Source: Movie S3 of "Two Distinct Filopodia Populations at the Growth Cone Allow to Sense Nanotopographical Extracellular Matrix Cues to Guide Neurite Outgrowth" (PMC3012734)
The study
The authors culture differentiated N1E-115 mouse neuroblastoma cells, which extend neurites, on laminin-coated glass that is either flat ("plain") or carries parallel ridges of polyurethane acrylate 350 nm wide and 350 nm high ("line"; the paper says it uses the pattern with grooves five times the ridge width). They compare neurite growth and cell shape on the two surfaces.

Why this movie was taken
It is part of the high-resolution live imaging of growth cones and their filopodia. Cells express Lifeact-GFP, which labels F-actin; no drug is mentioned for this movie. Fluorescence is shown in grey and appears inverted, so darker means more signal. Left panel: plain substrate; right panel: line substrate. The ridges are not marked, and their direction is not stated. The printed clock, in minutes:seconds, runs from 00:00 to 29:30, about 30 s per frame if frames are evenly spaced. Scale bar 10 µm.

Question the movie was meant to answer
How do the growth cone, its filopodia and their F-actin signal behave over time on each surface, and do the two surfaces differ?

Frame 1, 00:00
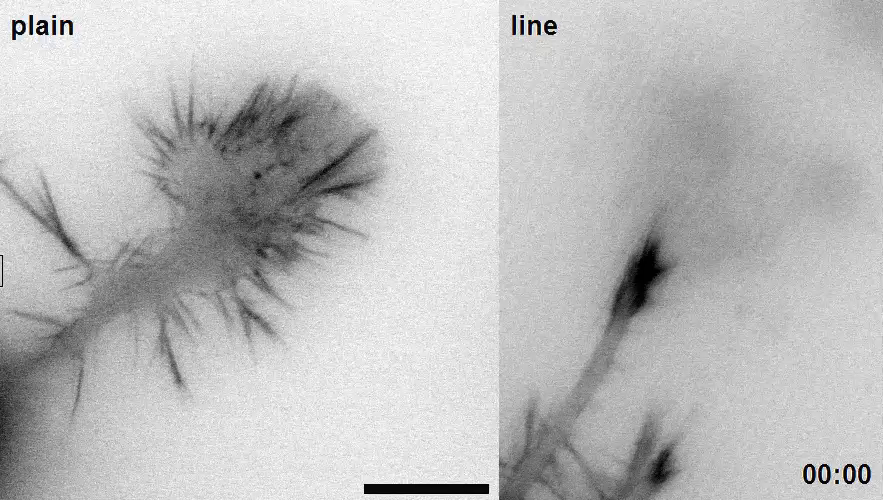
A growth cone is the motile tip of a neurite, where filopodia (bundles of parallel actin filaments) and the branched actin meshwork between them probe the surface. In growth cones generally, actin assembles at the leading edge while myosin II and membrane tension drive it rearward; integrins bound to laminin can grip that flow, turning it into traction and letting microtubules advance behind. The experiment asks whether 350 nm ridges, by restricting where adhesions can form, change how filopodia extend, stabilise and retract.

On plain laminin, the N1E-115 growth cone is spread into a fan roughly 15 µm across. Lifeact marks F-actin bundles radiating from its margin in many directions, some embedded in a thin veil at the front, and a few small puncta inside. The neurite shaft also bears filopodia along both sides, some forked or converging at their bases, so protrusion is not confined to the tip.

On the line substrate, the neurite is slender and nearly bare along its distal shaft, and F-actin is concentrated in a compact, tapered tip only about 3 µm wide, pointing along the neurite axis. A second process nearby ends similarly. Faint parallel striations in the substrate, about 1 µm apart, run within about 10° of the shaft. They are probably the ridges, although their spacing is about half the repeat expected of the stated pattern. PC12 neurites on nanogratings mostly align as closely (PMC3735603), so contact guidance is the likely reading here. One frame cannot yet reveal which filopodia are stable.

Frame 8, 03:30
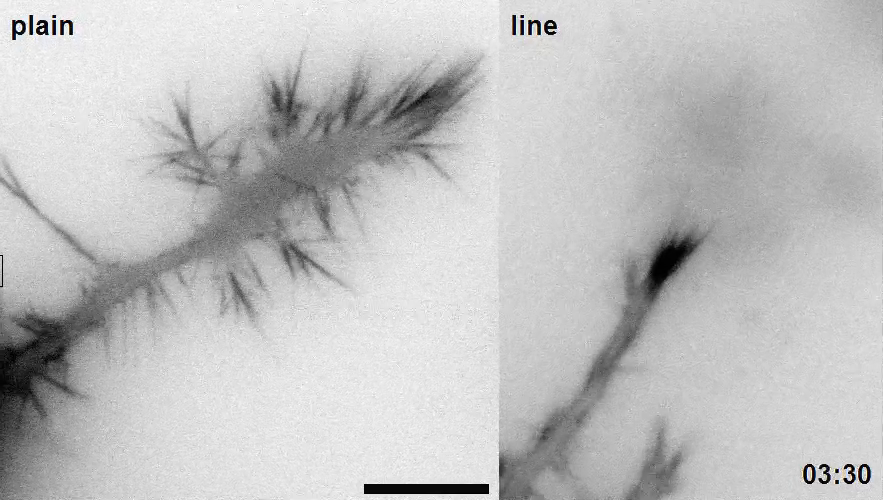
On plain laminin, the growth cone converts its fan into a new length of neurite. The veil first pushes forward, then narrows over the last 90 s, leaving a tapered tip of F-actin bundles angled forward; the front has advanced about 10 µm, nearly 3 µm/min. Filopodia along the former fan margin stay near their original sites while the body between them draws in, leaving spiky clusters flanking the new shaft. So at least some shaft filopodia are left behind by the passing growth cone, probably held by laminin adhesions. Others are short-lived: the long ones under the proximal shaft shrink or vanish. Microtubule entry and myosin-driven contraction would explain the narrowing, but neither is labelled. A second site of actin assembly opens at the far end of the neurite: from about 02:30 its base, perhaps the edge of the cell body, gains dense F-actin and then sends out radial spikes.

On the line substrate, the main tip advances only about 2 µm, keeping its dense, compact F-actin and axial direction, although a short side protrusion appears behind it. The neighbouring process loses much of its dense tip signal. Thus alignment does not mean faster advance here, though this compares single cells briefly.

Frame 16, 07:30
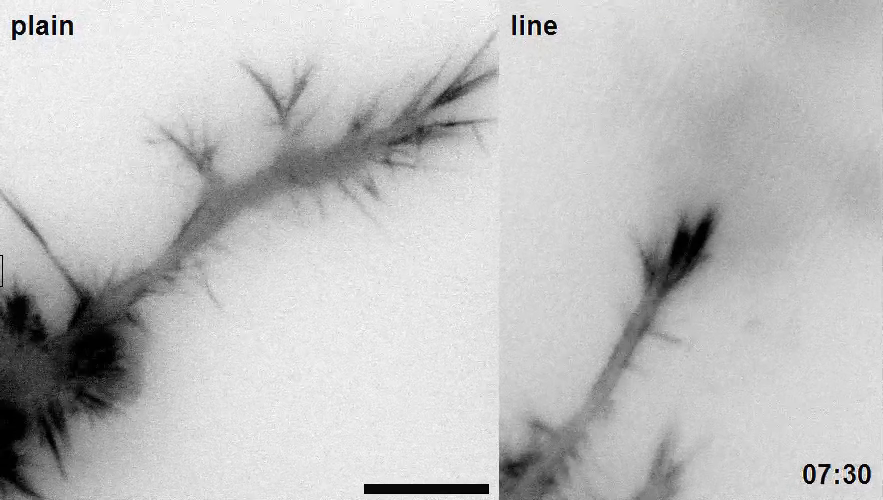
On plain laminin, the neurite keeps consolidating behind its advancing tip. The shaft narrows away from the two clusters the fan left on its upper flank, and these become forked, stalked remnants whose outer ends hardly move. This strengthens the case that adhesions hold them while the shaft tightens. Adhesion is not permanent, though: the lower-flank cluster thins to one long filopodium, which fades by 07:30. At the front, long F-actin bundles splay as the tip leaves view, so its speed can no longer be measured. The spiky region at the neurite base, probably the cell body's edge, keeps gaining dense F-actin; between 06:00 and 07:00 it bulges out between its radial spikes, then gains a rounded, paler rim. Local Rac-driven spreading is likely, but a bleb refilling with actin is possible.

On the line substrate, the tip advances about 2 µm while its dense F-actin resolves into a few roughly parallel bundles along the neurite axis. The side protrusion persists and a short shaft filopodium appears, so off-axis protrusion continues on this substrate even though most F-actin lies along the axis.

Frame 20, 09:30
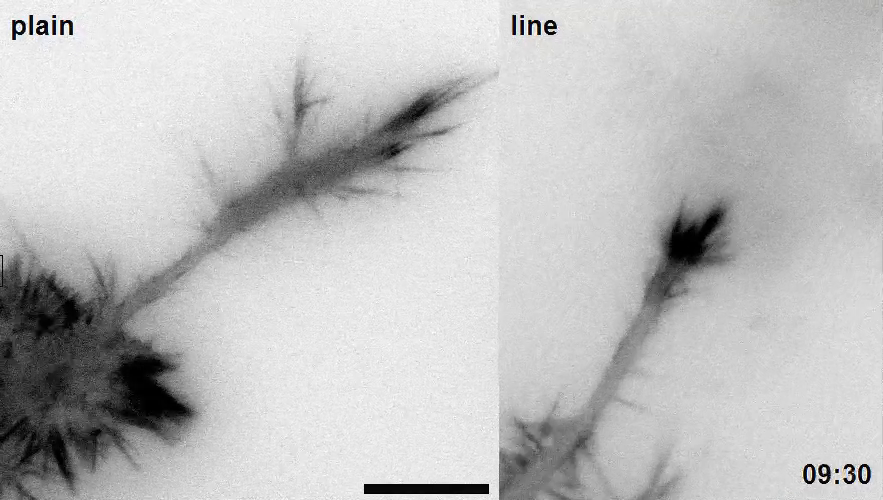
[clock 09:30] On plain laminin, protrusion is strongest at the neurite base, while the neurite itself tightens. The paler rim widens until 08:00. Dense F-actin then moves out to meet it and by 09:30 forms a forked wedge about 4 µm beyond the earlier margin. Continued advance with radial bundles favours actin-driven spreading over a refilling bleb, which would normally retract. The proximal shaft thins, straightens and loses most lower-flank filopodia, probably under tension. The nearer forked remnant fades to a few thin filopodia and the farther one narrows, so even the anchored clusters are temporary. The long filopodium at the base kinks, then disappears. At the tip, splayed bundles gather into fewer, and dense F-actin shifts back 2–3 µm, suggesting a pause or slight retraction.

On the line substrate, the tip barely advances. Its side protrusion is absorbed by 08:30, as the bundles compact into one mass that reopens into short, splayed prongs. F-actin thus keeps remodelling without net growth, and off-axis filopodia there look short-lived.

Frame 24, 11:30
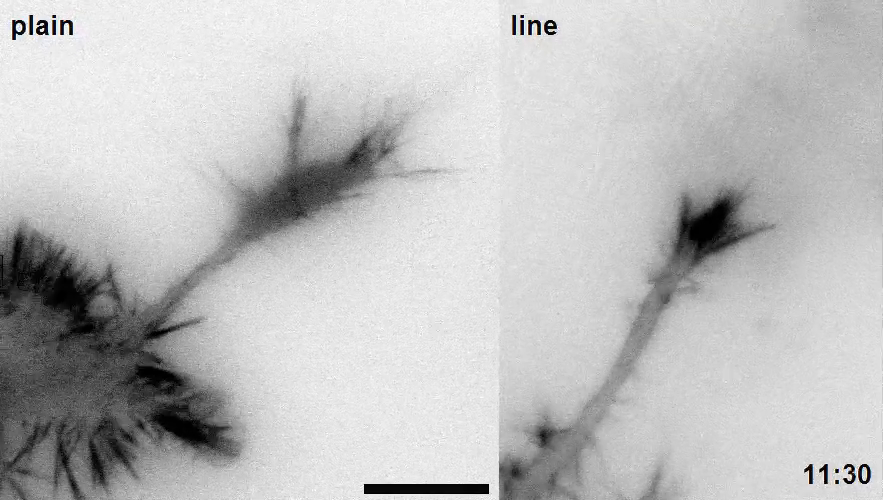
On plain laminin, the neurite now clearly retracts, confirming the slight pull-back suspected earlier. The dense tip F-actin weakens and shifts back about 6 µm, leaving pale, splayed threads ahead that are probably retraction fibres. The distal neurite shortens and thickens into a spindle around the base of the anchored remnant, while the shaft behind it stays thin. Actomyosin contraction against weakened front adhesions would fit, with the remnant resisting, though reduced actin assembly alone is possible. That remnant loses its fork but persists as a single stalk. Meanwhile, the cell-body wedge advances another 4–5 µm and divides into separate bundles with a paler rim at its front, and a new filopodium grows beside the neurite base. Protrusion is thus regulated locally within one cell.

On the line substrate, the tip gains only 1–2 µm. One oblique filopodium lengthens over at least 90 s, so my view that off-axis filopodia there are short-lived was too general.

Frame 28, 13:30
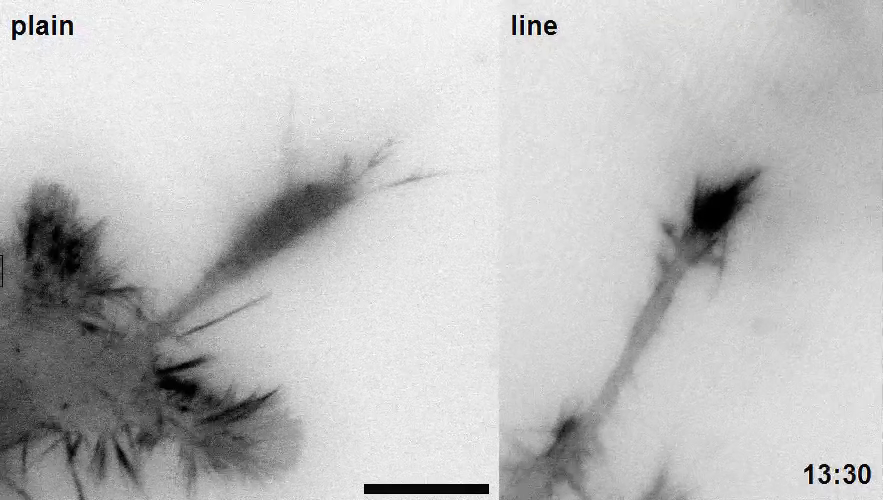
On plain laminin, the neurite keeps retracting, a little more slowly: its front draws back another 4–5 µm while the distal swelling smooths into a spindle extending toward its base. The last anchored remnant empties to a faint thread, so it probably no longer offers much resistance. Beaded threads persist ahead, as expected of retraction fibres. Meanwhile, the wedge at the neurite base advances about 5 µm, opening into a smooth-edged lamella with fewer dense bundles. A second lobe grows on the other side of the neurite base. Arp2/3-driven branching may be replacing bundled growth at the wedge, and the retracting neurite may return membrane or actin for it, though neither is shown. The filopodium beside the neurite nearly doubles to about 8 µm, but its growth slows and its F-actin signal weakens, especially near its base.

On the line substrate, the tip gains 1–2 µm and compacts into a forward-pointing wedge. The oblique filopodium weakens at its outer end by 12:30 and 30 s later a bent filopodium points backward along that flank. It is probably the same one, folded back after losing its tip attachment, rather than withdrawn into the tip. Short filopodia flank the rear of the tip; some may have been left behind as it advanced.

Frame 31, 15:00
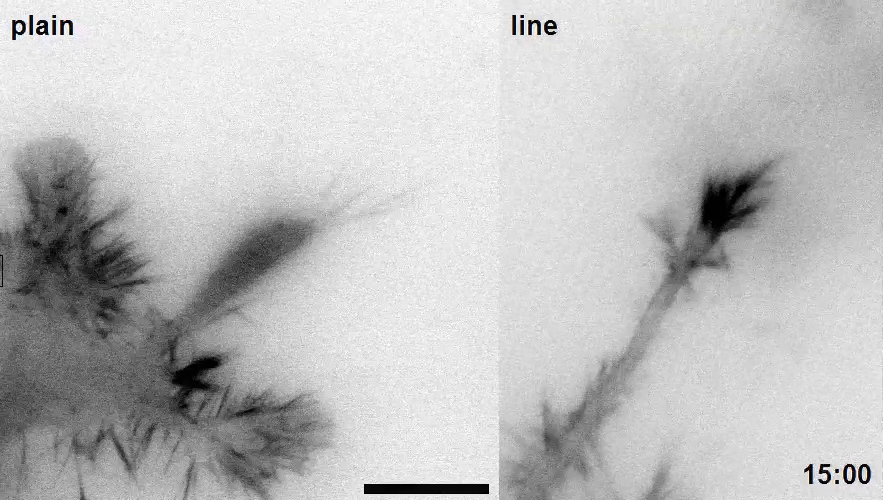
On plain laminin, the neurite's retraction continues and quickens: its spindle front draws back about 1 µm by 14:00 and another 3–4 µm over the next minute. The remnant's last thread thins almost to background, but a trace still runs toward its old site, so its F-actin drains before its attachment is clearly lost. The quickening therefore need not mean that a tether has snapped; stronger contraction or weaker adhesion elsewhere would also explain it. The retraction fibres stay stretched ahead but fade, so their outer ends probably still hold. The filopodium beside the base, already weakening, shortens and is reduced to a faint kinked trace.

The region around the neurite base keeps spreading. The upper lobe advances about 3–4 µm behind a smooth, pale lamellar rim, while the lower lobe gains 2–3 µm and its front becomes ribbed with fine bundles. Between that lobe and the neurite, dense F-actin briefly forms a ring-like patch, then a thick fork, perhaps a folding ruffle.

On the line substrate, the compact tip reopens into forward prongs that gain 1–2 µm, while its dense core hardly moves. The filopodia behind it change shape but keep roughly their positions; because the tip barely moves, this says little about how firmly they are anchored. New short filopodia appear along the proximal shaft.

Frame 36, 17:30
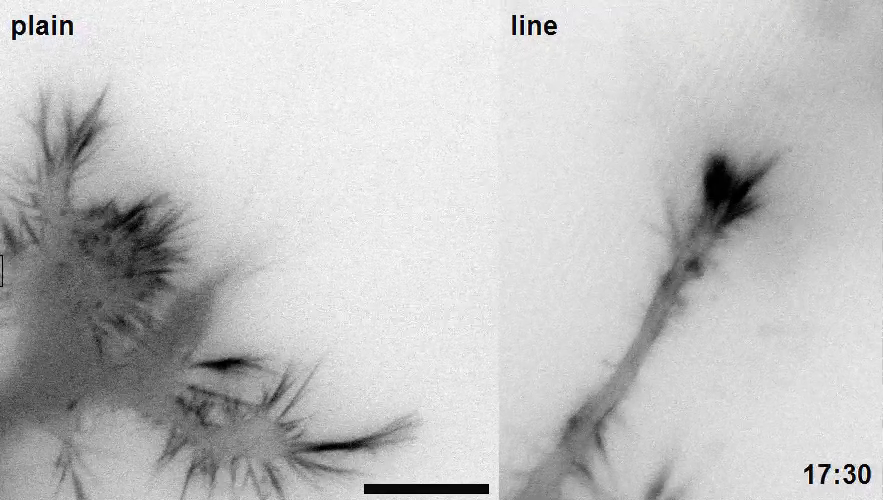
On plain laminin, the cell keeps withdrawing one neurite while building other protrusions. The neurite front draws back about 9 µm, 4 µm of it in the first 30 s, and the spindle pales and merges broadly with its base; its retraction fibres still point outward but fade. A very faint straight thread still runs from the shrinking spindle toward the site of the last flank remnant, clearest at 16:30–17:00. The thread therefore lengthens as the neurite leaves it, so its outer end probably stayed attached through the fastest retraction. Contraction probably continues as the neurite's contents return to its base.

The two smooth lobes switch to bundled protrusion. The upper one narrows to a stalk crowned by diverging bundles, its tips about 4 µm farther out, while its neighbouring wedge opens into a radial fan. The lower lobe loses its veil, leaving spread filopodia, and one dense bundle extends about 7 µm beyond its former front, perhaps starting a new neurite. Less Arp2/3 branching or more bundling could cause this. The thick fork loses one arm, but the other persists as a spear-like bundle, weakening my folding-ruffle idea.

On the line substrate, the tip stalls as its prongs merge into two dense masses. The filopodia behind it thin on one flank and nearly vanish on the other, so they are temporary.

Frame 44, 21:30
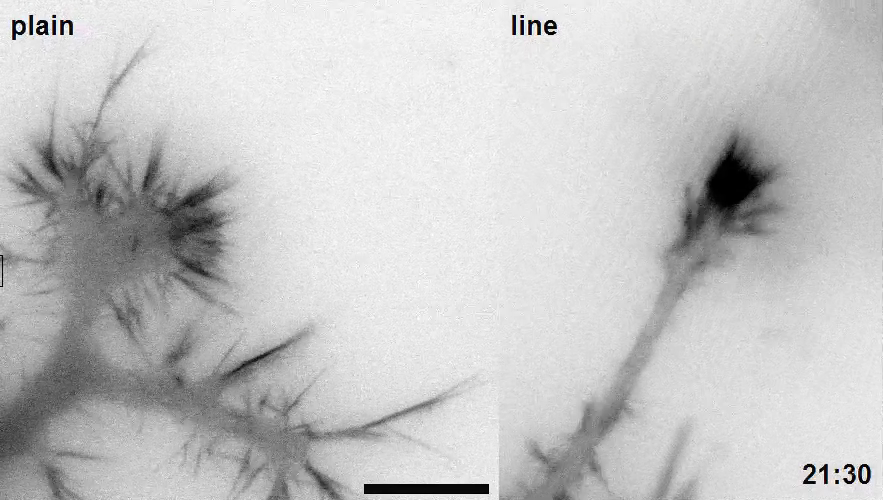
On plain laminin, the cell reshapes its broad protruding region into two branches. The old neurite is gone as a distinct process by 19:00. The cytoplasm between the lobes then thins into a Y with smooth, concave edges, as expected of a margin under tension between adhesive ends. What I called the cell body's edge may therefore be a broad proximal neurite; no soma is identifiable here.

Both arms end in growth-cone-like fans. The upper fan advances about 4 µm, regrouping its bundles toward its outer front, while filopodia on its rear flank stay in place as the margin withdraws. The neighbouring stalk shortens, leaving one long, kinked filopodium. On the lower arm, the leading bundle gains about 4 µm by 19:00, then slows and thins, while the spear-like bundle swings outward and lengthens.

On the line substrate, the tip gains only 1–2 µm as its two F-actin masses fuse. Filopodia reappear on both flanks, and the neighbouring process extends about 3 µm roughly parallel to the main neurite, consistent with shared guidance.

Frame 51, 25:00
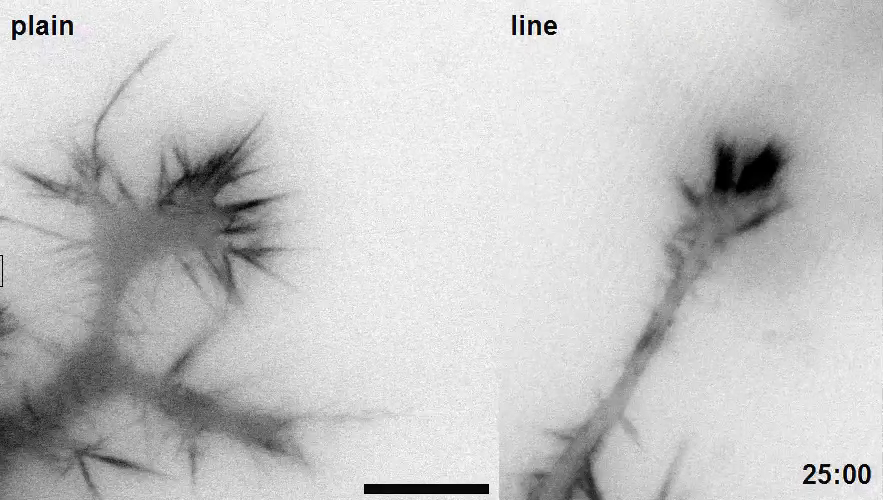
On plain laminin, the two branches diverge: the upper keeps growing while the lower loses most of its filopodia. The upper fan advances about 4 µm, and its crowded F-actin separates into spaced bundles after 23:00 as the neck behind it narrows, probably under tension. Its neighbouring stalk thins out, but the long kinked filopodium persists.

On the lower arm, the spear-like bundle buckles into a hook by 22:30, shrinks to a dense patch and is gone by 24:00, suggesting lost tip adhesion and then actin disassembly or withdrawal. The leading bundle shortens and fades to a beaded thread, weakening my idea that it was starting a neurite. The arm itself hardly retracts, so its body remains anchored without those bundles. Between the branches, one filopodium roughly doubles in length toward the upper fan.

On the line substrate, the fused F-actin mass splits from 23:00 into two prongs along the neurite axis, gaining only about 1 µm. One flank filopodium becomes dense and points forward, while the neighbouring process thins and shortens, so shared orientation does not ensure sustained growth.

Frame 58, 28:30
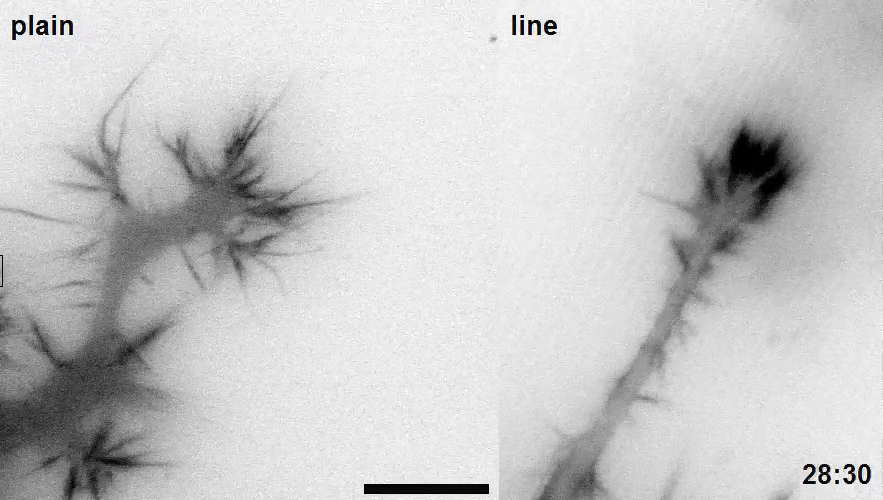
On plain laminin, the cell withdraws the lower arm while the upper branch keeps growing. The arm starts to shorten as the beaded thread disappears, by 25:30, and the now blunt, nearly bundle-free arm has drawn back about 11 µm by 28:30, fastest between 25:00 and 27:00. Anchorage of the arm's body therefore hardly outlasted its bundles; contraction after the last tip attachments failed is likely. Its end blurs, perhaps because it lifts off the glass. The filopodium between the branches is dragged inward with its base and darkens. Its faint outer end meets the tip of a filopodium of the upper fan at 28:00; by 28:30 the dense bundle has begun to swing away, leaving only a very faint thread along that path. Beneath the arm, spear-like bundles reorganise into a radial star.

The upper fan's crowded bundles gather into a spear by 27:00, extending the longest filopodium about 6 µm, as the body behind narrows and leaves flank filopodia spread out.

On the line substrate, the tip gains about 1 µm as its prongs and forward flank filopodium merge into one jagged mass. One thin sideways filopodium persists for over two minutes, and short ones multiply along the shaft, so off-axis protrusion continues.

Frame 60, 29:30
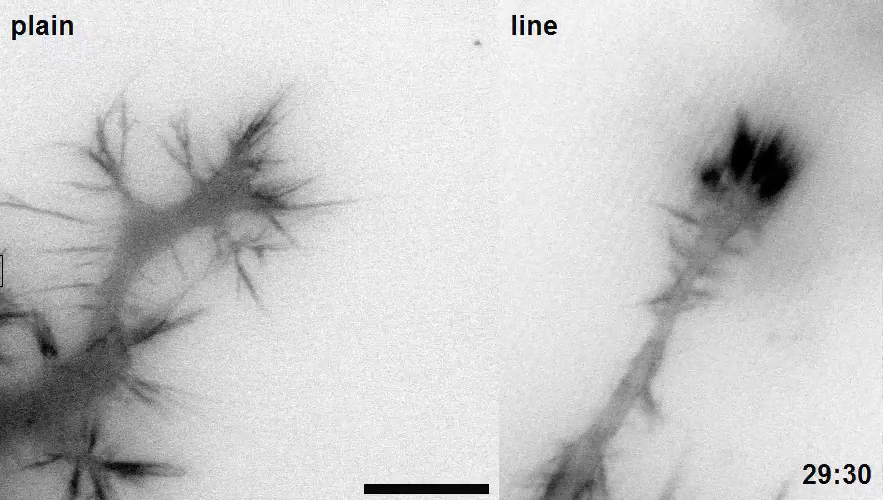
On plain laminin, the lower arm keeps contracting into the shaft. Its cytoplasm draws back another 2–3 µm, leaving short bundles spread outward, and the filopodium between the branches swings outward and extends about 2 µm. The faint thread it left behind now runs alone from near its base to the upper fan, so a fine link between the branches probably outlasts the dense bundle that lay along it. In the upper fan, the front stalls while paler cytoplasm fills in among thinning bundles. The lower-flank cluster is left on a narrow stalk, as in earlier consolidation, and the kinked filopodium loses its outer 3–4 µm. Below, the star favours one bundle, which extends about 3 µm.

On the line substrate, the dense tip splits into axial prongs with little further advance, and one flank bundle condenses into a separate patch. The sideways filopodium shortens, while others crowd the distal shaft.

Across these two cells, the plain one repeatedly builds and withdraws whole branches; the line one remodels a compact tip along one axis, without suppressing side filopodia.

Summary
A growth cone advances when actin assembly extends filopodia and veils and laminin adhesions hold against actomyosin pull. Lifeact shows only the F-actin part of that system. On plain laminin, the fan advanced about 10 µm by 03:30 and narrowed into neurite, leaving filopodial clusters on its flanks. The neurite began pulling back soon after 08:00, shortened at roughly 2–3 µm/min until 15:00, lost 4 µm in the next 30 s and was gone as a distinct process by 19:00. Meanwhile, the region at its base, which had gained dense F-actin from 02:30, spread two lobes that became branches by 21:30. The upper branch kept growing until its front stalled near the end. The lower lost its bundles and withdrew about 11 µm between 25:00 and 28:30, probably by contraction after adhesions failed. On the line substrate, one slender neurite kept its direction. Its dense F-actin tip gained roughly 11–12 µm over the whole movie (about 0.4 µm/min), repeatedly splitting into prongs and fusing, while side filopodia came and went.

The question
The movie answers this partly. Behaviour over time is clear. On plain laminin, filopodia radiate widely, and whole branches form and collapse (00:00, 09:30, 15:00, 21:30). On the line substrate, dense F-actin stays at the tip of a neurite that advances slowly along one axis without major retraction. Faint substrate striations, probably the ridges, run within about 10° of that axis, as expected of contact guidance. The line tip does not stay equally narrow: its dense F-actin widens from about 3 to 6 µm by 29:30, and side filopodia keep forming. The surfaces therefore appear to differ in directional persistence more than in the presence of off-axis filopodia. In another movie of the study (S5), a neurite on the line substrate carries a splayed tip until it turns along the striations, then a compact, dense one, which fits a link between alignment and dense tip F-actin. With one cell per surface and different starting shapes, this movie alone cannot show that the ridges cause the difference.

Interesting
1. On plain laminin, stationary filopodial clusters outlast the passing growth cone. The last one drains to a faint thread that is still stretched toward its old site at 16:30–17:00, after the fastest retraction (15:00–15:30). They are probably anchored at their outer ends; that they resist retraction, or that its quickening reflects a broken tether, is not supported. Image paxillin and a membrane marker with Lifeact, then cut a remnant by laser and measure recoil.

2. One neurite withdraws while neighbouring lobes spread (09:30–19:00), and later one branch grows as the other fails. Branches might compete for actin, membrane or microtubules, but coincidence is possible; my confidence is low. Label microtubules and membrane, sever or locally inhibit one branch, and test whether its sibling speeds up.

3. The line tip alternates between a compact F-actin mass and axial prongs (compact 13:30, pronged 15:00, fused 21:30, split 29:30). This could reflect cycles of bundling and adhesion on neighbouring ridges. The alternation is clear; regularity and cause are not. Image the ridges and vinculin together, vary ridge spacing, and inhibit myosin II.

